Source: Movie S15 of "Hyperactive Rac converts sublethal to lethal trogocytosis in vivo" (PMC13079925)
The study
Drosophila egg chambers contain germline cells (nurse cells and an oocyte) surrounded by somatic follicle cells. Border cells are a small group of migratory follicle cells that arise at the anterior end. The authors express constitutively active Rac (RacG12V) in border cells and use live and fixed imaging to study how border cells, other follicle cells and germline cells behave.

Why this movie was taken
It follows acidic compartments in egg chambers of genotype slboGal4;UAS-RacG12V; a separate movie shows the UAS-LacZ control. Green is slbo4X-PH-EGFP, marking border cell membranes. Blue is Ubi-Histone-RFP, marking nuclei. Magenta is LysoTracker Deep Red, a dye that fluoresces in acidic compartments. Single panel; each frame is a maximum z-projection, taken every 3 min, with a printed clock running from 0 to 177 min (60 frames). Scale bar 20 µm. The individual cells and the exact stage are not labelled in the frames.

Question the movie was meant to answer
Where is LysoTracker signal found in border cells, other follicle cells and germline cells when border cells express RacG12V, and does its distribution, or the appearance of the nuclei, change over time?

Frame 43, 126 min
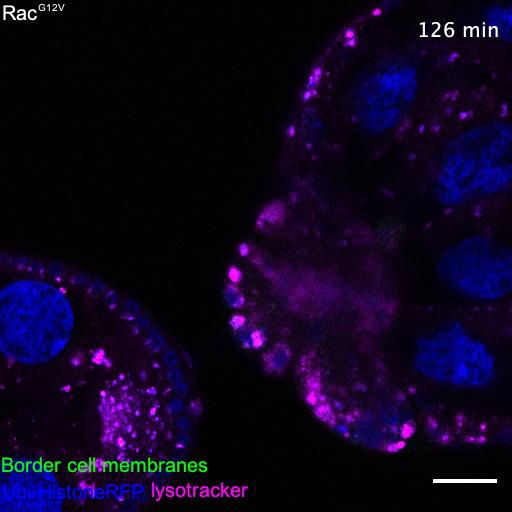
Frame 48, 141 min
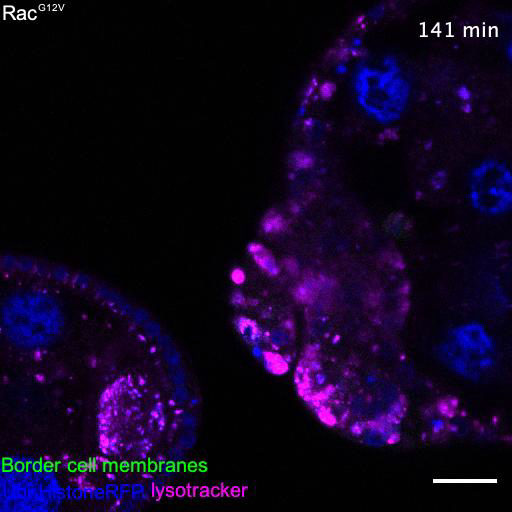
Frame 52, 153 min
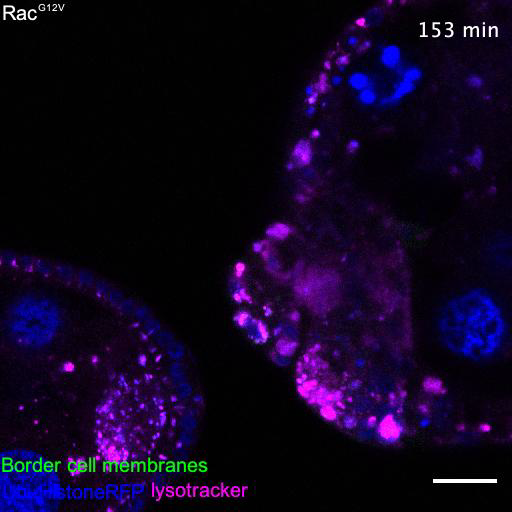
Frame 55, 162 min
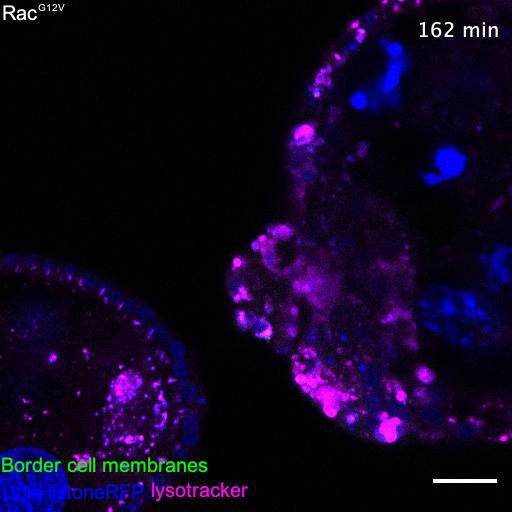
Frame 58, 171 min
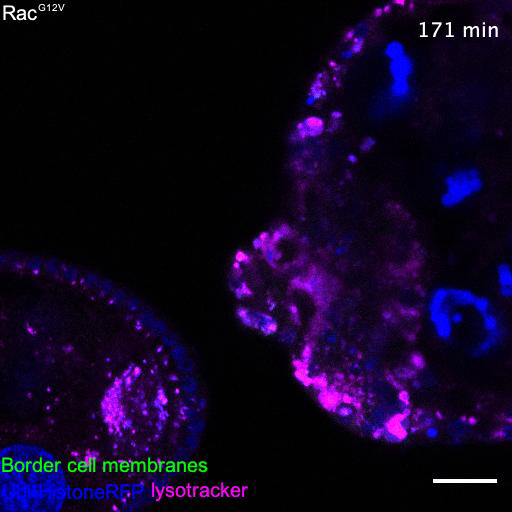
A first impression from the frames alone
Nurse cell death does not start in the visible cell closest to the acidic anterior mass. In the frames, the upper nurse nucleus, beside thin lateral follicle cells and well away from the acidic inner edge, collapses first (rim by about 135 min, balls by 150-153 min). The lower nucleus, which lies much closer to that edge, stays large and textured until about 156 min and collapses only at 168-171 min. If contact with the RacG12V-altered anterior tissue killed nurse cells one at a time, the nearest cell should go first. Inference: the trigger may be chamber-wide with cell-specific thresholds, may travel through ring canals, or may come from lateral follicle cells. The caveat is that one optical depth cannot show all contacts of each nurse cell, and some nurse cells are outside the field.

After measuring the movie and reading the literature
Nearest nurse cell is not first to die
In one fly egg chamber attacked by border cells with overactive Rac, the nurse cell whose nucleus lies closest to the acidic tissue at the front collapses about 20 minutes after a farther one, in keeping with the paper's own report that this death can begin far from the border cells and spread.

The observation is correct for the pair it names, in one chamber. The upper nurse nucleus is rimmed from about 135 min and fused into bright balls by 147-153; the lower keeps its texture until about 156 and becomes a ring or C-shape at 168-171. The lower nucleus lies 7-12 µm from the diffuse acidic core and the upper 24-36 µm. A right-edge nucleus is rimmed about as early as the upper, and a central nucleus is lost before its fate is seen, so 'upper first' holds only for the two nuclei followed to the end.

The inference is weaker, and the test that would settle it, 3D contact of each nurse cell with border cells, cannot be done here. The acidic mass is not the same thing as the RacG12V cells. Measured to the faint green border-cell patch, upper and lower nuclei are about equally far while the upper collapses (27 vs 30 µm at 126 min, 29 vs 28 at 147), and the early right-edge nucleus is nearer (12-21 µm). On the other side, the central nucleus, also near, was uncondensed at 138 min, and by 153 the lower one was nearer (20 vs 34 µm) yet still textured. S15 therefore shows that closeness to acidic follicle tissue did not set the order of this pair; it does not show that the cell nearest the killer was spared.

Other RacG12V movies are mixed. A farther nucleus leads in 2 of 4 informative ones: S9, where the posterior nucleus leaks at 85 min and an anterior one last at 95, and S7, by about one frame, with a nucleus beside the border cells last. S11 is a tie in which one of two near nuclei lags. S4 goes the other way, anterior nuclei slightly ahead.

The paper already holds the essential point. Movie S9's title says posterior nuclei fail first and the loss spreads, Fig 3F counts asynchronous chambers, and the text describes spread through the syncytium. It also shows a second slboGal4 domain at the posterior, outside S15's field. Fig 5 was read only as legend and text.

Cell-by-cell execution in a germline already committed as a whole is the best reading, at about even odds. The order is seen; chamber-wide priming, ring-canal spread and cell thresholds are untested. What is left as new is small: nobody has plotted collapse order against border-cell contact.

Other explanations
Not mutually exclusive; each figure is for its being an important part of the S15 result.

1. Wrong reference structure, about 60%: the acidic mass is mostly tissue without green border-cell signal. To the green patch the two compared nuclei are equidistant (gaps 26-32 µm through 147 min) and the early right-edge nucleus is nearer. Against: green is faint, border cells may be out of plane, the central nucleus at a similar gap was still uncondensed at 138, and the lower became nearer (20 vs 34 µm) by 153 without yet collapsing.

2. Hidden 3D contact by the upper cell, about 30%: focus jumps and no nurse membrane marker. Cannot be tested here. S9's order suggests contact is not always needed, but distance to border cells was not measured in S9.

3. Second source at the posterior, about 20%: slboGal4 is also on in posterior follicle cells, with caspase there before germline death (Fig S5B). Fits S9; S15's posterior is out of frame.

4. Lateral follicle cells kill the upper cell, about 10%: spots are near it and stretch-cell RacG12V can kill, but those cells are not reported slboGal4 targets. Not tested.

5. Imaging artefact, under 5%: ball formation and shrinkage exclude it.

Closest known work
PMC13079925 (source, opened, whole text) is the nearest. Same: genotype, asynchronous condensation, posterior-first nuclear leakage, spread through the syncytium. Left as new: only the S15 order and its distances, and the observation in S7 that a nucleus beside the border cells lags.

PMC8228772 (review, opened, passages only): starvation death is synchronous; developmental nurse-cell nuclei are compressed and degrade asynchronously. Differs: no RacG12V, no order against distance.

PMC6613820 (not opened, search abstract): follicle cells acidify and kill nearby nurse cells in development.

PMC13143007 (commentary) and PMC12707272 (preprint): tried, unavailable.

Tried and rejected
Green-peak search over the whole frame locked onto the printed clock (y = 36); discarded and redone in a restricted window, checked by eye. At 156 min the search lost the patch, so distances stop at 153. Gap to the whole acidic mask failed for the upper nucleus from 141 min because the mask joined lateral spots; the core alone was used. Neighbour-chamber correlation (0.54-0.72) was too noisy to date focus jumps. S7 boxes were set by hand and its right nucleus is cut by the frame. S6 showed only late condensation.

